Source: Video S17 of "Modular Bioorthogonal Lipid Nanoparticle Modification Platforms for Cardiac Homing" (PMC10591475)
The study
The authors build two-part proteins that anchor in lipid nanoparticle membranes and can carry CshA, a bacterial fibronectin-binding domain. They test in cultured mouse myoblasts and in living zebrafish larvae where the modified nanoparticles and the separate proteins go.

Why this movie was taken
It is one of the protein-only controls. A zebrafish larva, 2 days postfertilization, was injected in the duct of Cuvier with 2 nL of 30 µM protein fusion 3 (mCherry joined to SpyTag3), without nanoparticles, membrane anchor or CshA. The heart was then filmed live on a confocal laser scanning microscope. Red is mCherry, so it reports the injected protein; the protein carries no GFP. Single panel; fish strain and time since injection are not stated. The printed clock runs from 0.00 to 30.30 s; many frames in the file are repeats. Scale bar 50 µm.

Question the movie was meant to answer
Where is the red protein signal in the heart region, how strong is it, and how does it behave over the recording?

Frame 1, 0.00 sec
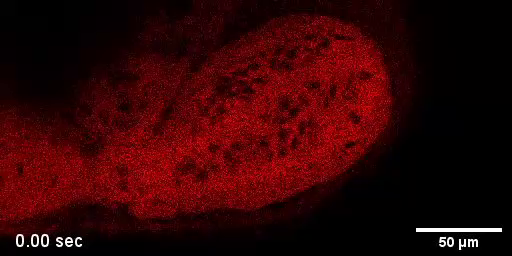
The heart of a 2-day zebrafish larva is a looped, two-chambered pump: blood from the paired ducts of Cuvier enters through the sinus venosus, the atrium fills and contracts, and the ventricle ejects it toward the gills and body. A thin endocardium lines each chamber inside a beating myocardium. Protein injected into the duct of Cuvier therefore reaches the heart directly with venous return. The fusion has neither a membrane anchor nor the fibronectin-binding CshA, so this control asks whether mCherry-SpyTag3 simply travels in plasma or lingers on the heart wall by itself.

At this moment the protein fills the blood space. mCherry is strong and fairly even through a broad, rounded chamber and the channel continuous with it, with a weaker, less sharply bounded region alongside, perhaps a neighbouring part of the heart lying partly out of focus. The many dark gaps, several micrometres across, are most likely blood cells, mainly erythrocytes, that exclude the protein and so stand out as shadows in labelled plasma. The chamber edge carries no obvious bright rim, so there is no sign of enrichment on the endocardium. The chamber looks well filled, but one frame cannot settle whether it is atrium or ventricle, or its phase in the beat.

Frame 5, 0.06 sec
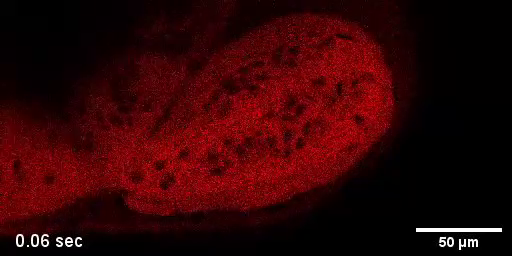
The heart is at the turn from filling to contraction: the chamber is still full, but its myocardium is beginning to draw in at the junction with the adjoining channel. There the lower edge moves inward by about 5 µm and leaves a sharper shoulder, while the free end advances by only about 1 µm, so filling has almost stopped. A neighbouring segment narrowing on its own remains possible until the next wall movement is seen.

Blood within the chamber has been rearranged. Near the junction, erythrocyte shadows now form a small group of distinct, rounded gaps where there had been fewer, blurrier ones. Cells are therefore moving through the plasma, but this one step does not let me match individuals, so I cannot say whether they entered from the channel or were pushed toward it. Their crisper outlines may mean slower flow here, since fast cells smear during a scan.

mCherry remains spread through the plasma with no bright rim on the wall, consistent with freely circulating protein.

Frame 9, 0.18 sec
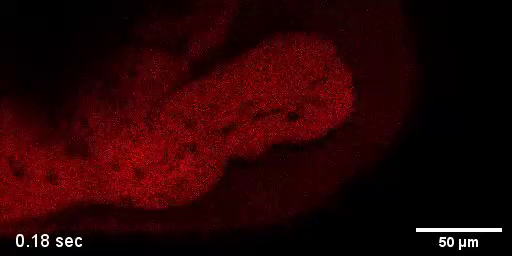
The chamber has gone into systole. Within about 0.12 s its myocardium pulls the wall in. The lower wall nearest the junction moves inward first, while the free end is still rounded; the free end then retracts by roughly 20 µm. Meanwhile, the segment beside the junction narrows and then bulges again beyond a notch. Blood squeezed from the free end may help refill it, although fresh inflow or heart movement through the optical plane could contribute.

Fewer erythrocyte shadows remain in the chamber, and some are drawn out along its long axis, as expected if flow has sped up. Two shadows in the adjoining channel move by no more than about 2 µm per 0.06 s between 0.06 and 0.18 s, so blood upstream has probably paused while the chamber contracts.

mCherry dims in the smaller chamber, probably because less blood lies in focus. The retreating wall leaves only faint diffuse signal behind and still shows no bright rim, so the protein moves with the plasma.

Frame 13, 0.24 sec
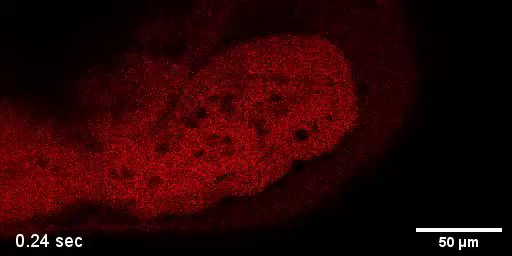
The chamber has swung from systole into filling. The lower wall, drawn in at 0.18 s, moves back out by roughly 20 µm, while the free end shifts by only about 2 µm, so the chamber regains volume mainly by widening. The notch has gone and the bulge beside the junction merges with the rest of the cavity. It was therefore probably a fold of contracting myocardium, not a fixed boundary. The wall nearest the junction pulled in first and bulged back first, as expected if a contraction wave runs from there to the free end.

Squeezing blood from the free end cannot alone explain this, since the whole blood space in view has grown by over a tenth; fresh blood has probably entered, perhaps through the channel. More than a dozen erythrocyte shadows, mostly rounded, replace the few drawn-out ones, suggesting cell entry and slower flow within the chamber. The two channel shadows no longer match, as expected if venous flow has restarted.

mCherry spreads with the expanding plasma and still leaves no bright rim on the wall.

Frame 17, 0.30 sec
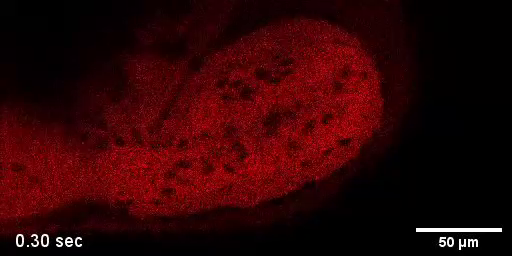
The chamber is still in diastole, and filling has now reached its free end. In 0.06 s the far wall moves out by about 15 µm and the upper wall by nearly 10 µm, while the lower wall near the junction, which re-expanded earlier, barely moves. Relaxation and refilling therefore follow the same order as contraction, junction first and free end last, which supports a wave along the myocardium. The scalloped lower wall also smooths out, as expected when inflowing blood stretches relaxed muscle.

Roughly twice as many erythrocyte shadows now occupy the chamber, including near the free end, so blood has probably entered rather than just shifted within it, although cells coming into focus may add to the count. The neighbouring region brightens too, with a dark strip, probably unlabelled wall, separating it from the chamber; it may be filling or moving into the optical plane.

mCherry remains even between the cells and shows no bright rim on the stretched wall, again behaving as plasma protein.

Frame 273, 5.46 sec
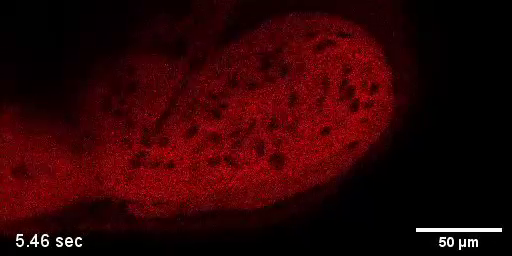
The heart has kept pumping steadily for about five seconds without the injected protein collecting on the wall. The latest beat repeats the order seen at the start: the myocardium at the junction pinches in first, the lower wall follows, the free end retracts last, and the junction end re-expands before it. Averaged over these seconds a beat takes about 0.34 s, close to 3 per second; 325 ms was reported for normal 2-day embryos [PMC3473062]. Contraction sweeping away from a wide channel that stays filled suggests an atrium fed by venous inflow, as in that work, where contraction begins at the inflow; the valves are not visible here.

Not every dark gap is a blood cell. One beside the lower wall of the free end recurs in beat after beat and travels with the wall, so it is probably an endocardial or other wall cell bulging into the lumen. Moving erythrocyte shadows also dot the neighbouring region, supporting a second blood space there.

mCherry remains strong in plasma; the dimming of about 2% in the channel is small beside beat-to-beat variation. No bright rim has built up on the wall, so this control still gives no sign of binding without CshA.

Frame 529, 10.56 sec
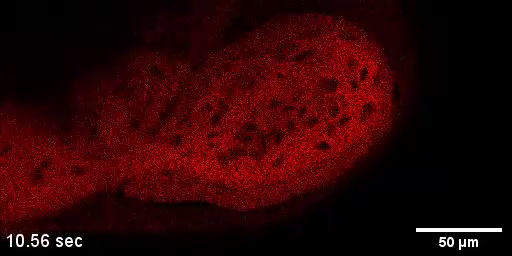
The heart keeps the same pumping pattern after about ten seconds, and the protein still behaves as a plasma label. The chamber is full, and its lower wall is just beginning to pinch beside the channel, as it did at 0.06 s. A beat still takes about 0.34 s. The chamber shrinks within about 0.12 s and refills more gradually, over about 0.2 s, as expected when active myocardial shortening alternates with relaxation and venous filling.

Erythrocyte shadows are again numerous but differently arranged, so blood cells continue to be mixed or exchanged between beats.

mCherry in the blood is about 4% weaker than at the start, a gradual dimming that could be bleaching or slight clearance. Just outside the lumen at the free end, small dark patches interrupt a faint haze; they return with the wall in each beat and are probably wall tissue that excludes the protein. The haze could be out-of-focus blood or a little protein in the pericardial space, and it has dimmed slightly too. With no bright rim either, free mCherry-SpyTag3 shows no sign of accumulating on the heart wall.

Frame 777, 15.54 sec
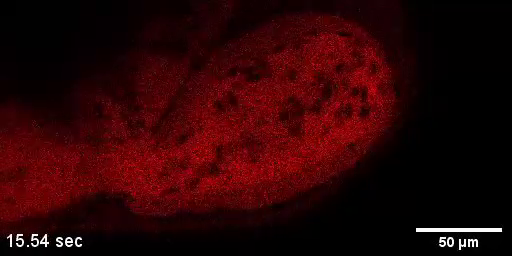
The inflow now looks pulsatile: venous blood slows as the chamber becomes full, pauses while it contracts and moves on when it refills. In the beat ending here, a small group of erythrocyte shadows in the channel slips back by a few micrometres just before the pinch, holds nearly the same place for about 0.12 s as the chamber shrinks, then is gone once the wall re-expands. The two shadows at 0.06 and 0.18 s paused at the same phase. The slight backward shift may be recoil of blood or movement of the channel itself; no large backward flow is visible there, which strengthens the reading of an atrium fed by the venous channel.

The beat still takes about 0.33 s and runs from junction to free end, so pumping has not slowed.

mCherry in the full chamber is about as strong as at 10.56 s, without a bright rim. The surrounding haze has not grown, and the free protein still behaves as plasma.

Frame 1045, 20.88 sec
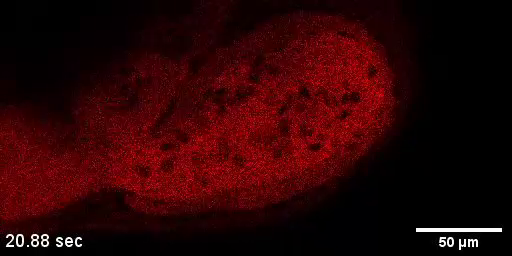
After about 21 seconds the heart is pumping with nearly the same rhythm and the same junction-to-free-end order, and the full chamber holds about as much mCherry-SpyTag3 signal as at 15.54 s. Since the start, however, signal in the venous channel has slipped by about 6 to 7%, and the haze outside the heart has dimmed at least as much. Bleaching or drift in detection fits such shared dimming at least as well as loss of protein from plasma.

Venous inflow again pauses and restarts. A small clump of erythrocyte shadows in the channel holds its place as the chamber contracts, seems to shift roughly 5 µm toward the chamber as the junction relaxes, then disappears during filling. This supports blood entering an atrium, if it is the same clump.

The faint haze around the chamber keeps the same outer limit when the wall retracts by about 20 µm, with a darker band, probably unlabelled myocardium, hugging the wall. The vacated space also stays equally bright while the chamber refills. Out-of-focus blood should change with the beat, so pericardial fluid with a little protein or background fluorescence now seems likelier. The wall still carries no bright rim.

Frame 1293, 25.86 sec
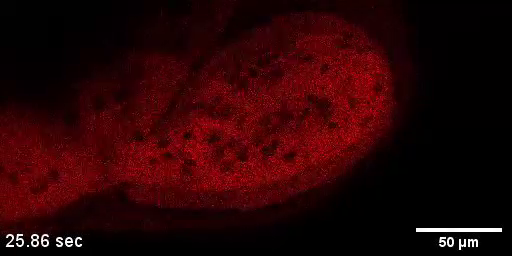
The heart keeps beating about every 0.33 s after about 26 seconds, and this cycle hints at where the chamber's blood goes. As the junction pinches, some two dozen erythrocyte shadows crowd toward the free end. About 0.06 s later the free end has shrunk and dimmed, with only a few shadows left, while those in the venous channel stay nearly in place. Most of this blood probably leaves through an outlet outside the optical plane, as expected for an atrium emptying into the ventricle. The junction meanwhile re-expands with a cluster of about ten cells, which could be fresh inflow or some blood pushed back from the free end.

mCherry varies between beats, but beneath that variation the blood has dimmed slowly, by roughly 8% since the start. Along the lower wall the signal is weaker than in the lumen and has fallen further, by about a fifth, so the curved blood space there probably slopes out of focus and the focus has drifted slightly. That is the opposite of wall enrichment, and the surrounding haze has not grown.

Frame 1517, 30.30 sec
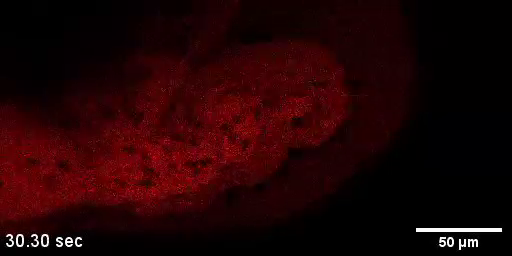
The atrium, as I read it, ends the recording at the turn from systole to filling, with its free end emptied and its junction end already refilling. In this last beat the junction pinches at 30.18 s while the free end is still full; by 30.24 s the order has reversed, and at 30.30 s the free end retracts further. Meanwhile, erythrocyte shadows near the junction increase. Shadows in the venous channel hold during the pinch, then seem to shift toward the chamber, favouring fresh inflow over blood pushed back.

The dimmer mCherry than at 25.86 s reflects this phase: the same chamber was comparably bright when full at 30.12 s. As the wall retracts, faint haze occupies the vacated crescent beyond a thin dark band, supporting pericardial fluid over out-of-focus blood.

Over 30 seconds, mCherry-SpyTag3 signal in plasma falls gradually by about 9 to 10%, and the haze falls by a similar fraction, so bleaching or detection drift is at least as likely as clearance. No bright wall rim appears. The free protein therefore shows no detectable cardiac binding here, although slower or weak accumulation could be missed.

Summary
The atrium, as I read this chamber, fills from a venous channel and empties by a contraction that starts at the channel junction and ends at the free end. The first beat shows this: pinching at 0.06 s, systole at 0.18 s, junction re-expanded by 0.24 s, free end refilled by 0.30 to 0.36 s. Most blood probably leaves for the ventricle through an outlet outside the optical plane. Later beats near 5, 10, 16, 21, 26 and 30 s repeat the order. Wall movement is regular throughout, one beat every 0.33 to 0.34 s, so about 91 beats at 3.0 per second, quickening by about 2% if anything. Each beat empties the chamber in about 0.12 s and refills it in about 0.2 s.

mCherry-SpyTag3 travels in plasma, with probable erythrocytes as moving shadows. Their number and arrangement change within each beat, as expected if blood is exchanged or mixed. A few dark gaps instead return with the wall in nearly every beat and are probably wall cells. At 30.30 s the atrium is dim mainly because its free end is emptied.

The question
The protein signal lies in blood within the chamber and venous channel, is weaker in the neighbouring blood space, and leaves a faint haze outside the wall. It is strong at 0.00 s, still clear when the chamber is full at 5.46 and 20.88 s, and moves with blood rather than staying on the wall, as 0.24 and 30.30 s show. No bright wall rim develops. A comparable view of the heart in Video S5, with coated nanoparticles, does show a bright chamber rim, so a strong rim would have been visible.

Matched for phase of the beat, the blood dims steadily by about 9 to 10% over 30 s. The haze dims by a similar fraction, and other films of the study also dim, so bleaching or detection drift is at least as likely as clearance. Blood beside the lower wall dims more, by about a fifth, which fits a small focus drift.

The movie answers location and short-term behaviour clearly, but strength only relatively. Slow or weak binding, and a matched comparison with CshA, remain untested.

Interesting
First, contraction and refilling both run from junction to free end, with a lag of about 0.1 s. This fits excitation spreading from the inflow, where pacemaker cells lie in zebrafish and where contraction starts at 2 days [PMC3473062]. I am fairly confident of the order but not of a speed, because distinct frames are 0.06 s apart and each is probably scanned line by line. Faster calcium or voltage imaging would test it.

Second, faint haze fills the crescent vacated by the wall at 0.24 and 30.30 s, beyond a thin dark band. Its outer limit hardly moves, and where it is uncovered it stays level while the chamber refills, which argues against out-of-focus blood. A little protein may have entered pericardial fluid, by leakage or during injection. Confidence is moderate; autofluorescence could contribute. Uninjected larvae, z-stacks and a larger tracer would help.

Third, erythrocyte shadows in the channel slow just before atrial contraction, pause during it and then move on, with only a few micrometres of backward shift. The inflow junction may narrow enough to limit reflux. Confidence is moderate, since individual cells are lost once filling is fast; labelled erythrocytes and high-speed velocimetry would test it.

